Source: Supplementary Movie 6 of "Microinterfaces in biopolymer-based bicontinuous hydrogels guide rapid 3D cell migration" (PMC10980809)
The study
The authors make a two-domain hydrogel by mixing enzymatically crosslinked gelatin with a guest-host (GH) hyaluronic acid network, giving gelatin-rich and gelatin-poor domains. They embed spheroids of meniscal fibrochondrocytes (juvenile bovine knee meniscus) and study how cells move out through the gel.

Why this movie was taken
It is part of the work on how cells mechanically interact with the gel. The gel is the 3% GH formulation and contains 0.2 µm fluorescent beads, whose displacement serves as a proxy for traction force. Left: maximum projection of a 5 µm stack, gelatin-rich domain green, cell magenta (legend says actin; the methods describe a live plasma membrane stain). Right: particle image velocimetry of bead displacement; arrows show direction, and colour (bar 0 to 1) shows magnitude normalised within each frame, so colours cannot be compared between frames. Filmed on day 3 after embedding, one frame per 10 min; the cell was selected for moving along one axis, and the image was rotated to align that axis. Scale bar 50 µm.

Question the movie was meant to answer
How does the surrounding gel move, where and in which direction relative to the cell, as a cell travels through it?

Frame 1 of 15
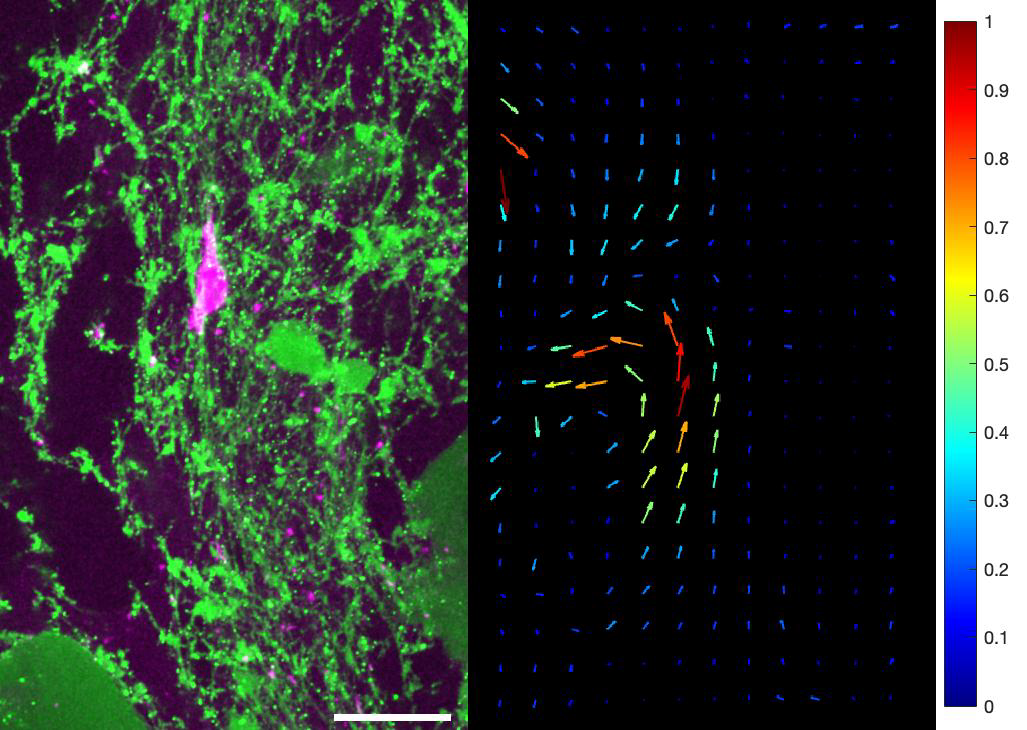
A meniscal fibrochondrocyte, three days after its spheroid was embedded, is migrating through a two-domain hydrogel. The gelatin-rich domain forms a network of beaded strands with a few smooth, dense bodies, and the dark gaps between are gelatin-poor, presumably mostly guest-host hyaluronic acid. Gelatin carries integrin-binding sites, so cells like this normally grip such strands, pull on them with actomyosin, and release at the rear to advance. Beads in the gel move with it, so their displacement reports where the cell pulls or lets go, though not force itself.

The cell is now polarised and seems to be gripping its surroundings. It is a spindle about 50 µm long, with a long taper at one end and a shorter, blunter one at the other, lying along a tract of strands that share its axis. Whether it followed or aligned them cannot be told yet, nor can its direction of travel.

The gel appears to be drawn in from both ends, as expected of a contracting cell. Displacement is strongest just beyond the blunt end and points toward the cell, with weaker inward motion beyond the tapered end. Gel beside the blunt end moves sideways, away from the cell, which simple contraction does not explain. Strong vectors at the far edge may reflect another cell or an edge effect.

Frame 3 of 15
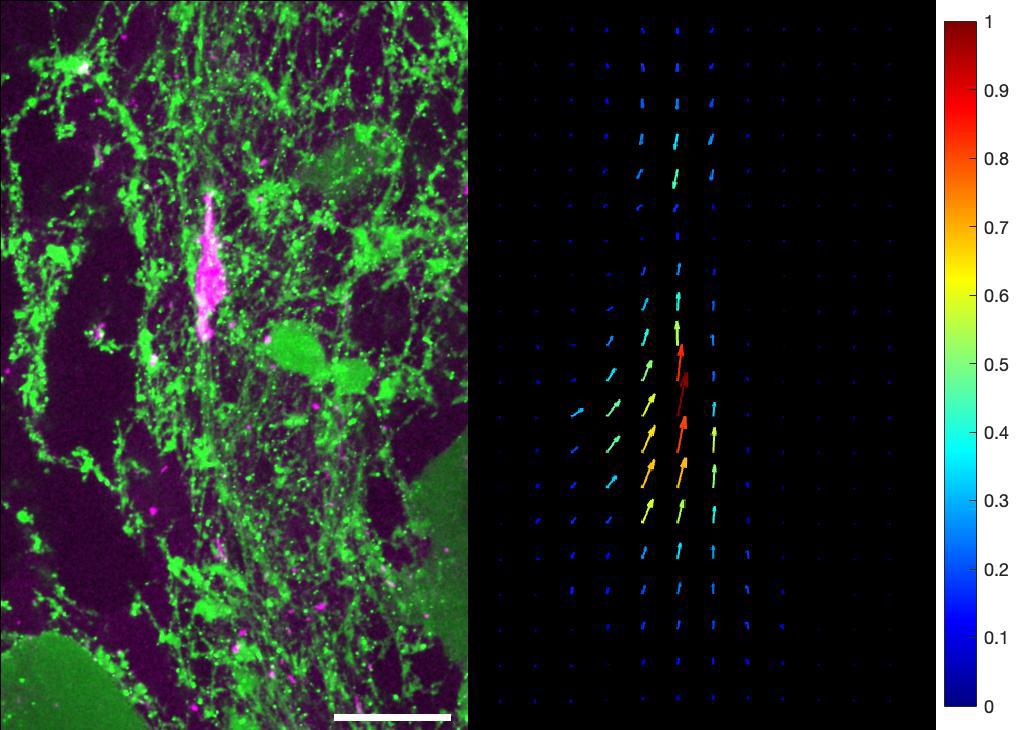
The fibrochondrocyte is extending at both ends while pulling harder on the gel between them. In the first 10 minutes the blunt end reaches about 8 µm along the strand tract, then draws back about 4–5 µm and narrows. The taper, at first mostly a faint thread, thickens, sprouts small side projections and lengthens by about 6–10 µm overall. The cell body barely shifts, so this is probing ahead of any clear translocation, probably by actin assembly with grip on gelatin strands. Both ends have advanced, so the front cannot yet be named.

Gel motion settles into an inward, two-ended pattern concentrated along the axis, stronger beyond the blunt end. There the gelatin strands move toward the cell by about 0.7 µm in the first 10 minutes and 1.6 µm in the next, while the blunt end draws back. A gripped protrusion pulled in by actomyosin would explain this. The meeting point of the opposing motions shifts from the cell body toward the tapered end, so gel beside the body now moves that way too.

The earlier sideways and far-edge vectors have gone, so they were transient or tracking errors, not a sustained pull.

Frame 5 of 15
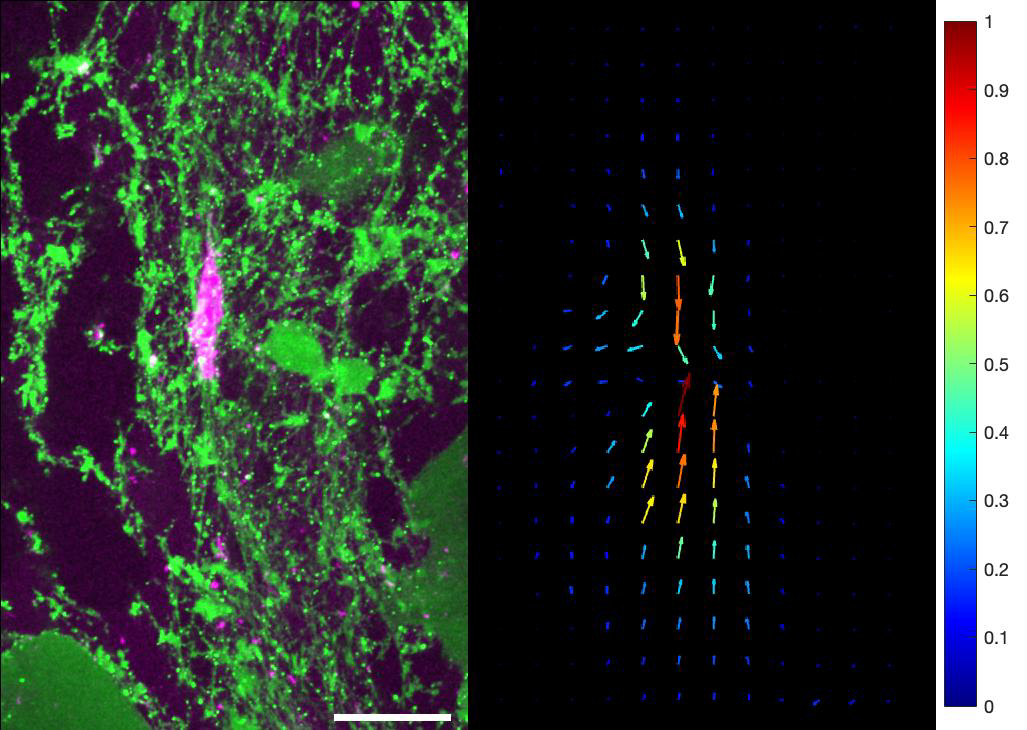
The fibrochondrocyte is now translocating, led by its blunt end. Over 20 minutes the blunt end advances about 16 µm, the tapered end withdraws by about 20 µm, and the bulk of the cell follows along the strand tract. The taper is therefore a retracting tail.

The gel first moves forward with the cell, by up to about 1.5 µm in 10 minutes, mostly alongside the body and front half. Gel beside the front half had been drawn the other way just before, so its motion is a reversal. Gel just ahead stays where it had been pulled to, neither drawn further nor springing back. A general release at the front is therefore unlikely; the advancing cell probably drags gel beside it forward, with some local recoil, while keeping hold of gel ahead. Inward motion of about 1 µm then reappears ahead of the front while gel along the rear and body still moves forward. The two flows meet near the leading end, suggesting the front has re-gripped or resumed pulling, probably through integrins and actomyosin.

Sideways motion returns on one flank, so it is less likely to be a tracking error; axially compressed gel may be bulging outward.

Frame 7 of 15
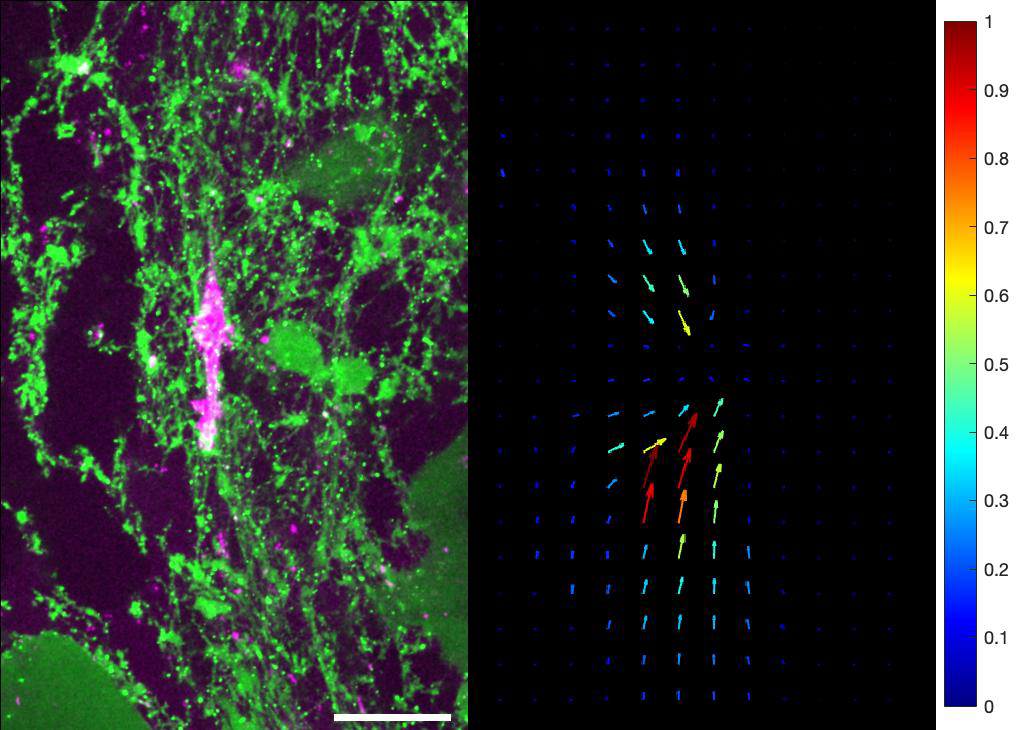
The fibrochondrocyte is now extending a long leading protrusion while its bulk lags behind. The front advances about 30 µm along the strand tract in 20 minutes, faster in the second half, while the thick body moves only a few micrometres and the tail shortens slightly. The cell therefore stretches from roughly 60 to 85–90 µm, with a narrow neck joining the body, which probably holds the nucleus, to a widened tip. Small side projections on the body and tip may be extra contacts with the strands.

The front pulls as it grows: the strongest gel motion now lies alongside and ahead of the new tip and points back toward the body, supporting the earlier re-gripping idea. Gel by the tail still moves forward, though less strongly within this frame. The opposing flows meet in a quiet zone at mid-cell, as expected of actomyosin contracting between two anchored ends.

Outward motion beside the body spreads briefly, then vanishes, so any bulging is short-lived. Gel on that flank now moves in toward the tip.

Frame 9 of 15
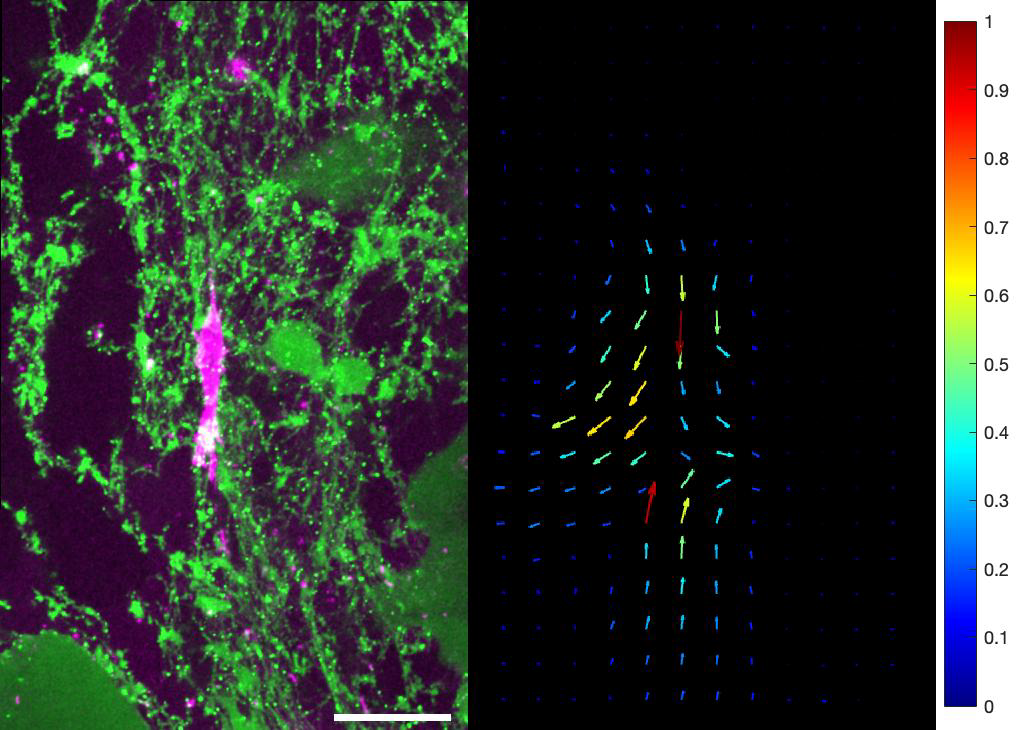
The fibrochondrocyte is now bringing its body and tail up behind the long protrusion. In the first 10 minutes the body hardly moves and its side projections reach their greatest length; in the next it moves forward, about 10 µm in all, narrows, loses most of those projections and spreads into the neck while the tail shortens. Actomyosin contraction is probably squeezing the nucleus-containing body forward as lateral contacts release. The tip slows at first, then forks, with a thin prong advancing about 10 µm along a strand.

Gel along the tail and body moves forward by up to about 2 µm in 10 minutes, while gel just ahead is still pulled back by about 1 µm. The meeting zone therefore shifts from mid-cell to near the tip, as it did during the earlier translocation. There the flow turns outward on both flanks, most widely toward the gelatin-poor gap. Gel on that flank had just been drawn inward, so some recoil is possible. But strands there move outward by about 2.5 µm over the two intervals, more than they had come in, so axially squeezed gel bulging sideways is the likelier main cause. Outward motion lasts through both intervals, so it is recurrent.

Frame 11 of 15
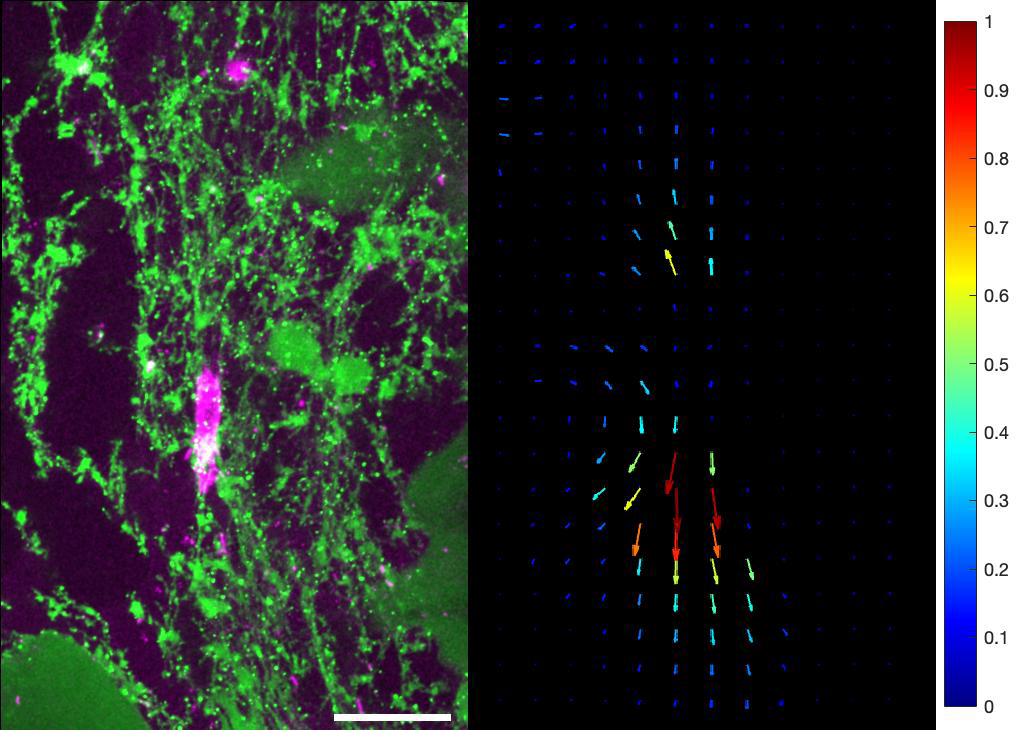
The fibrochondrocyte is now completing its step by releasing its rear and shortening. The tail retracts about 40 µm and the body moves forward about 20 µm, both faster in the second half, while the tip gains only about 5 µm. The cell shrinks from roughly 90 to 55 µm, losing its neck, taper and forked tip. Rear adhesions have probably let go, so contraction gathers the cell toward its front. A rounded bulge swells beside the tip midway and is gone 10 minutes later; it may be a bleb driven by contractile pressure.

The tail first withdraws about 17 µm without the gel behind springing back: gel along the body still moves forward, with rearward pull surviving mainly beside the bulge. Then the pattern reverses. Gel where the tail had been springs back about 2 µm, while gel around and ahead of the front moves forward by up to about 2.7 µm. Gel ahead had been drawn toward the cell by about 8 µm since filming began and has now recovered more than half of that. Recoil of stretched gel explains both ends better than dragging alone, although the arriving body could also push gel ahead. In aligned fibre matrices, fibroblasts similarly stretch fibres, then move forward as the trailing edge fails and the matrix recoils (PMC6414652). A narrow dark channel behind the tail may be space the cell has just vacated.

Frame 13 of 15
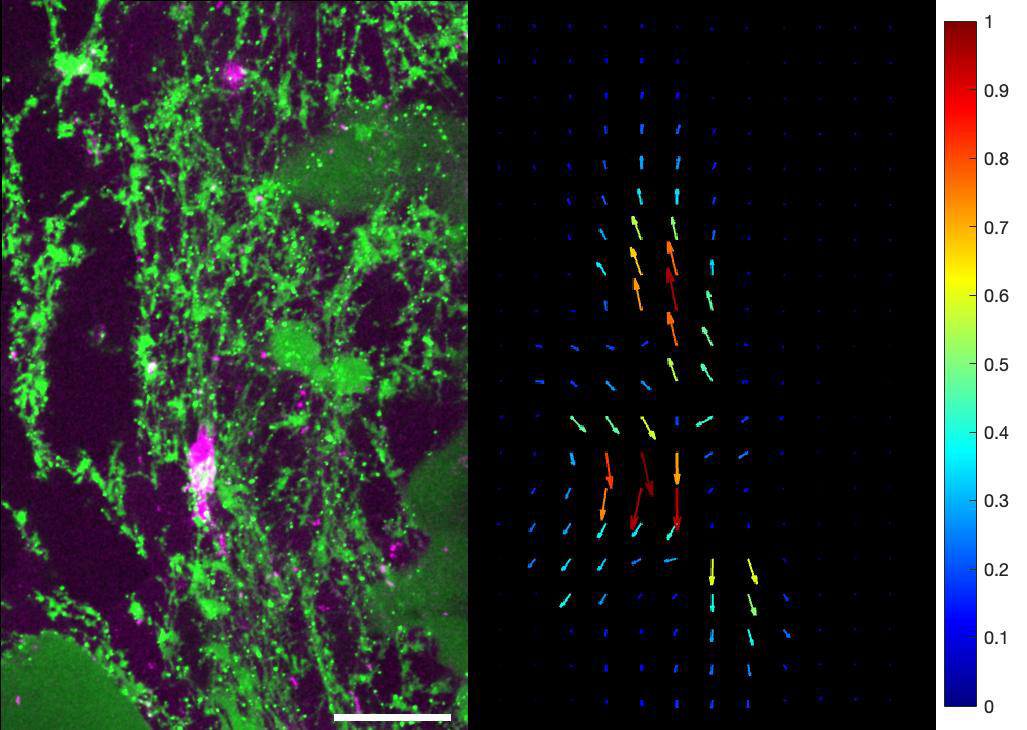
The fibrochondrocyte is taking another contracting step: a small reach at the front, then rear release. Over the first 10 minutes its tip extends a thin prong about 7 µm, while the tail thins into fine threads, probably retraction fibres still attached to the matrix. The tail then withdraws about 20–25 µm and the thick body advances about 15–20 µm, but the front gains only about 6 µm more, so the cell shortens from roughly 55 to 43 µm. Its imaged area also falls by about a third without the cell broadening, so part of it may be leaving the imaged slab.

As the tail lets go, gel behind it springs back by about 1 µm, roughly half as far as in the previous release, supporting elastic recoil there. Gel around the body and front moves forward by about 1.5–2 µm in each interval, with no clear rearward pull ahead. It spreads outward beside the front and closes inward beside the rear, where the body has just left. Gel at the front first returns to where it lay at the start of filming, then moves about 4 µm beyond it, while gel some 50 µm farther ahead barely follows. Recoil can explain the return. The overshoot and the squeezing of gel ahead point to pushing or dragging by the advancing cell, with the caution that the gel was probably already drawn in when filming began.

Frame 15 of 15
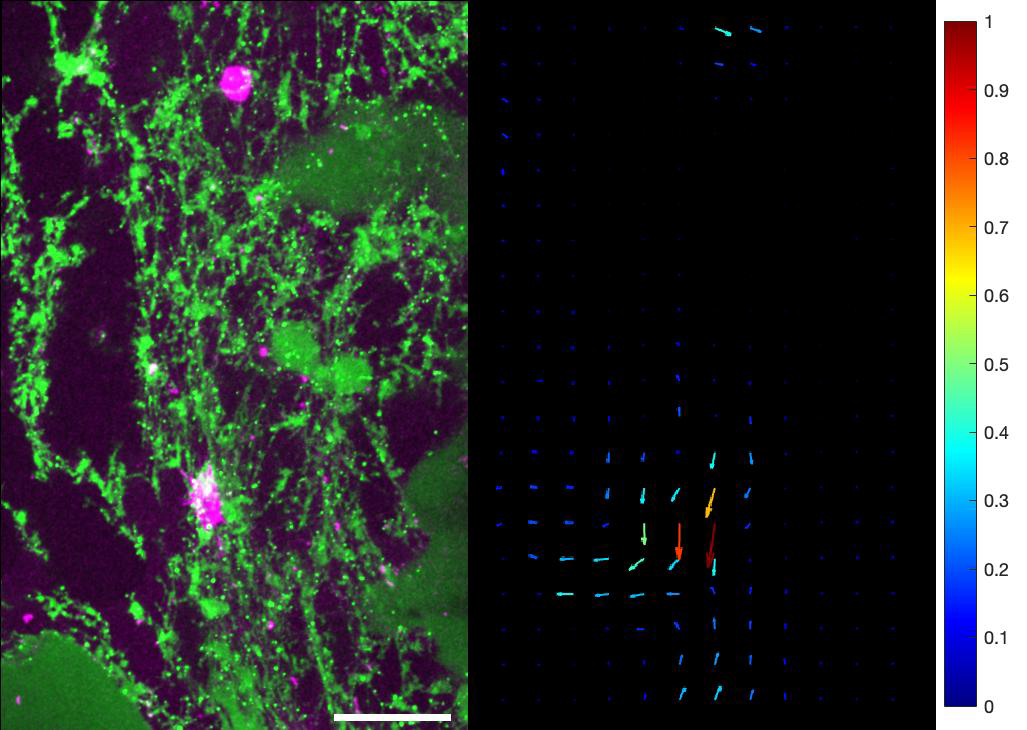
The fibrochondrocyte is finishing its contracting step, gathering its rear and body against a front that advances only 2–3 µm. The rear moves up about 13 µm in the first 10 minutes and only about 3 µm in the next, so the cell shortens from roughly 43 to 30 µm almost entirely in the first interval, then becomes broader. Its imaged area drops again in the first interval, so some of this compactness may be the cell leaving the imaged slab. No new leading protrusion forms; the brightest thread lying ahead of it has been there since filming began and is not a new outgrowth. Short side projections reach out on the flank facing the gelatin-poor gap. Forward reach has paused, and these may be lateral contacts.

Gel beside the body moves forward in both intervals, by about 2.4 and then 1.7 µm. Backward motion behind the cell is about 0.5 µm and then almost nil, suggesting most rear tension had already been released. Later, gel ahead moves back toward the cell by up to about 0.5 µm, and the opposing flows meet near the front, where gel turns outward toward the gap. Rebound of gel just driven forward is possible. But the farther gel ahead had never returned fully from the earlier pull, so movement still closer to the cell slightly favours renewed pulling, even without a visible protrusion.

A rounded second cell, visible far behind for over an hour, enlarges from about 11 to 16 µm across, probably entering the imaged slab, and may account for the isolated vectors nearby.

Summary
The meniscal fibrochondrocyte advances in steps along a tract of gelatin-rich strands. It reaches forward, pulls on gel at both ends, then releases its rear. This probably relies on integrin grip and actomyosin contraction, neither of which is imaged. From 0 to 20 min both ends probe while gel is drawn in ever faster. By 40 min the blunt end leads. From 40 to 60 min a long protrusion stretches the cell to about 85–90 µm, and by 80 min body and tail are following. Between 80 and 100 min the rear lets go and the cell shortens to about 55 µm. A smaller reach and release follows by 120 min. By 140 min the cell is compact, about 30 µm long, and forward reach has paused, although part of it may have left the imaged slab. The body travels roughly 90 µm in total, or about 40 µm per hour. The cycle resembles the stretch-and-recoil migration described for fibroblasts in aligned fibre matrices (PMC6414652), though 10-minute sampling cannot show how sudden the recoil is. Beads report gel displacement, so force itself is inferred.

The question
Largely answered for displacement. Gel moves mainly along the cell's axis, and its direction changes with the step; each vector map matches the strand motion of the preceding 10 minutes. While the cell is extended, gel ahead moves back and gel behind moves forward (frames 3, 5, 7, 9). The meeting zone shifts from mid-cell toward the front as the body follows (frames 7 to 9). On rear release, gel behind springs backward while gel around and ahead of the front moves forward (frames 11, 13). In frame 15 gel beside the body moves forward and weaker opposing motion returns ahead. Sideways motion recurs near the meeting zone.

The vectors are normalised within frames, but the gelatin strands give absolute distances. Gel ahead is pulled back 1–2.5 µm per 10 min at the main pulls, about 8 µm in total by 80 min. It returns to its starting position by 110 min and ends about 5–7 µm beyond it. Gel beside the rear is carried forward about 6 µm and recovers about half. Recoil explains the return; the overshoot suggests pushing or dragging by the cell, but the unstressed position of the gel is unknown.

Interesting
Sideways gel motion often points toward the gelatin-poor gap (frames 1, 5, 9, 15). That domain may yield more easily when gel is squeezed axially. Confidence is moderate for the pattern, low for the cause. Domain microrheology and cells with gaps on either side would test it.

Recovery is incomplete. Gel beside the rear remains about 3 µm forward, and part of the dark channel behind the tail (frame 11) stays open for 40 min, while a stretch closer to the cell refills. A narrower gap already lay near the open part at the start. The matrix may recover elastically in part while keeping some deformation, perhaps because guest-host bonds rearrange. Confidence is good for partial recoil, low for a cell-made channel. Lysing the cell and tracking beads would measure what remains, and a protease inhibitor would test digestion.

Gelatin and cell signals overlap strongly near the front (frames 9, 11) and in the compact cell (frame 15). Much of this is a gelatin clump that lay ahead of the cell in frame 1, was drawn toward it, overrun, and then carried forward. Pulling and gathering existing strands is therefore likelier than uptake, but strands above or below the cell would look the same in projection. Confidence is moderate. Single optical sections, and dye-quenched gelatin for uptake and degradation, would decide.

